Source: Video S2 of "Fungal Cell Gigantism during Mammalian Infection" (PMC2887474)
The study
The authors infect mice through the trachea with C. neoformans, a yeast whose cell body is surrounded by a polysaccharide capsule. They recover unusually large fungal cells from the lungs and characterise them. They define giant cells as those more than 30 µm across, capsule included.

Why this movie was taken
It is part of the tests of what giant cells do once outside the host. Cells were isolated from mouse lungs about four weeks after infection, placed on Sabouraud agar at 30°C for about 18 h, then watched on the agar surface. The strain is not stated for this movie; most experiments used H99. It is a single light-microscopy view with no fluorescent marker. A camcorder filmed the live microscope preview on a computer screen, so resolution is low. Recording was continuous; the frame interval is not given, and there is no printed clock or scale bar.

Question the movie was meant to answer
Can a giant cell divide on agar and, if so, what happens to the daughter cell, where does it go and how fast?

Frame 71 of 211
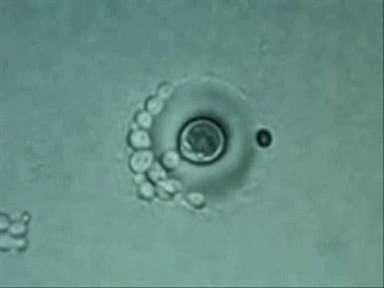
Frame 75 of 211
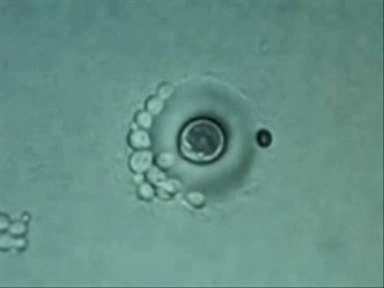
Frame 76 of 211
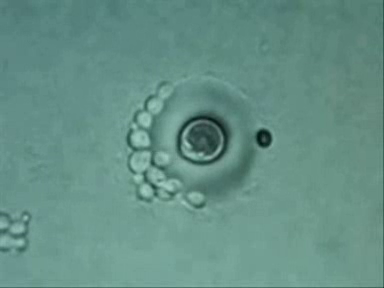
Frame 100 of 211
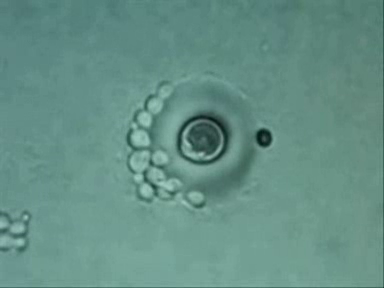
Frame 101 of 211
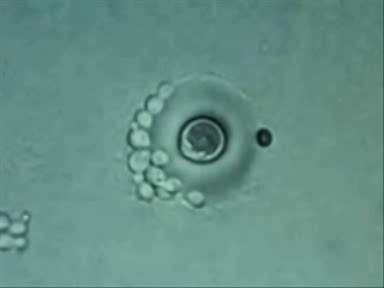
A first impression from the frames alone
The daughter is held, then leaves in an abrupt, decelerating burst without recoil. Seen: the daughter stays at the mother's wall through frame 71, is separated by a narrow gap in frame 75, is farther out in 76, and gains little after the mid-80s. It never returns toward the mother. Established: a yeast has no swimming motor, and inertia is negligible at this size, so motion lasts only while a force acts. Inference: stress was stored before release, in wall turgor at the septum, in compressed polysaccharide or in crowded neighbours. A link or a gel yield point then failed, and the push relaxed or was balanced. Separation in a heavily encapsulated yeast may thus be a mechanical ejection as well as enzymatic septum digestion.

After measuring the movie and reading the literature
Giant yeast cells shoot off their daughters
A giant Cryptococcus cell holds its daughter at its wall, then the daughter slips outward in under about half a second, slows and stops among its siblings; the source paper already describes and pictures this ejection, although one of its four budding videos shows a much slower, uneven exit.

Untested first: no movie changes turgor, capsule or septum enzymes, so the store of stress and the trigger stay unknown. One of four budding events, S4, goes against a single sudden release, and mother recoil is clear in only one.

What is seen. In the main movie a giant Cryptococcus cell holds its daughter at its wall for about 69 frames. The daughter then moves outward: 0.6 px at frame 70, 3.5 at 73, 6.7 at 76, 7.9 at 80, 9.1 at the end, never returning. Distant objects stay within about 0.25 px, so it is not a stage or focus jump. The camcorder filmed a preview that changed only every two to four frames; the jump is real, but its peak speed and exact curve are not resolved. Two siblings in its path are shoved outward by about 1.8 px.

Hold and outward exit occur in 4 of 4 events; the abrupt, slowing burst in 3 of 4. S1 and S3 complete 88% of the change in one or two frames. S4 takes about 60, speeding up, slowing and speeding up again.

'Without recoil' is true of the daughter. The mother is another matter. In S1 she steps about 0.34 px away from the departing daughter, more than any of 32 patches across the field, and a control image with the daughter removed shows no false shift. In S2, 1 or 2 of 7 patches move as much, depending on the mask; S3 is at the noise floor; S4 shows none.

What is inferred. Without a motor or useful inertia, a force must act throughout. Outward-moving siblings argue against a pull by the colony, and S1 fits a push between mother and daughter. I put mechanical ejection at about 80% for the three fast events, and one mechanism for all four at about 45%. Capsule holes (Figure 2) could lower drag, and enzymes could be the trigger.

What is known. The source paper reports this. Figure 5B shows this event with times, 5A and 5C show S1 and S3, and the text names ejection, a motive force and displaced neighbours. PMC7957021 likens budding force to a projectile launch, and fast mechanical separation is known in bacteria. Left over are S1's single backward step and S4's slow exit. The printed 20-50 m/h also looks too high for S2, if the bar is 10 um and frames run at 25 per second, neither of which is documented in what I read.

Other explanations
1. Stage, coverslip, fluid or focus disturbance: against, since distant objects stay within about 0.25 px and the field patches in S1 and S3 stay put. <3%.
2. Gradual creep hidden by screen refresh: partly right as a limit. The preview updated every 2-4 frames, so true peak speed is unknown; but the daughter is static for over 60 frames, then four distinct positions follow in ten. About 5% as a full explanation.
3. Slide through a pre-formed capsule tunnel (the source paper's proposal; holes are seen in Figure 2D-F): supplies low drag, not force. About 45% as a contributor; untested here.
4. Enzymatic septum digestion as the trigger of passive stress release: compatible with the hold, about 60% as trigger; untested.
5. Continued growth, or capsule swelling: poor fit to S1-S3, about 20-25% for S4; untested.
6. Pull by fibres or surface tension towards the colony: Figure 2C and E show fibres between a small cell and the capsule, so tethers exist, but in S2 the neighbours move outward rather than inward. About 7%.

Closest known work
Nearest: PMC2887474, the source (opened): same event, ejection and motive force stated. Left over: S1's backward step of the mother and S4's slow, uneven exit.
PMC7957021 (opened): conjectures a mechanical protruding force from the mother, likened to a projectile launch; no release kinetics or recoil in the passages read.
PMC4478440 (opened at passages): capsule stiffness; antibody traps daughters in the capsule. No burst in those passages.
PMC4999543 (opened at passages): fast mechanical daughter separation in Gram-positive bacteria; same general class, different organism.
PMC2887476 (opened at passages): companion paper; titan cells bud; nothing on ejection in those passages.

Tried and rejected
Recoil in the main movie: rejected as proof; 2 of 7 (far wall) and 1 of 7 field patches step as much, sub-templates disagree and the mother also shifts sideways. Recoil as a general rule: rejected by S3 and S4. Exponential fit as evidence of elasticity: rejected, too few refreshes. One law for all events: rejected by S4. Stage or focus jump: rejected. Duplicate-frame check in S1, S3 and S4: uninformative, every frame differs slightly. Absolute speed: not claimed; frame rate and bar length are undocumented in what I read.

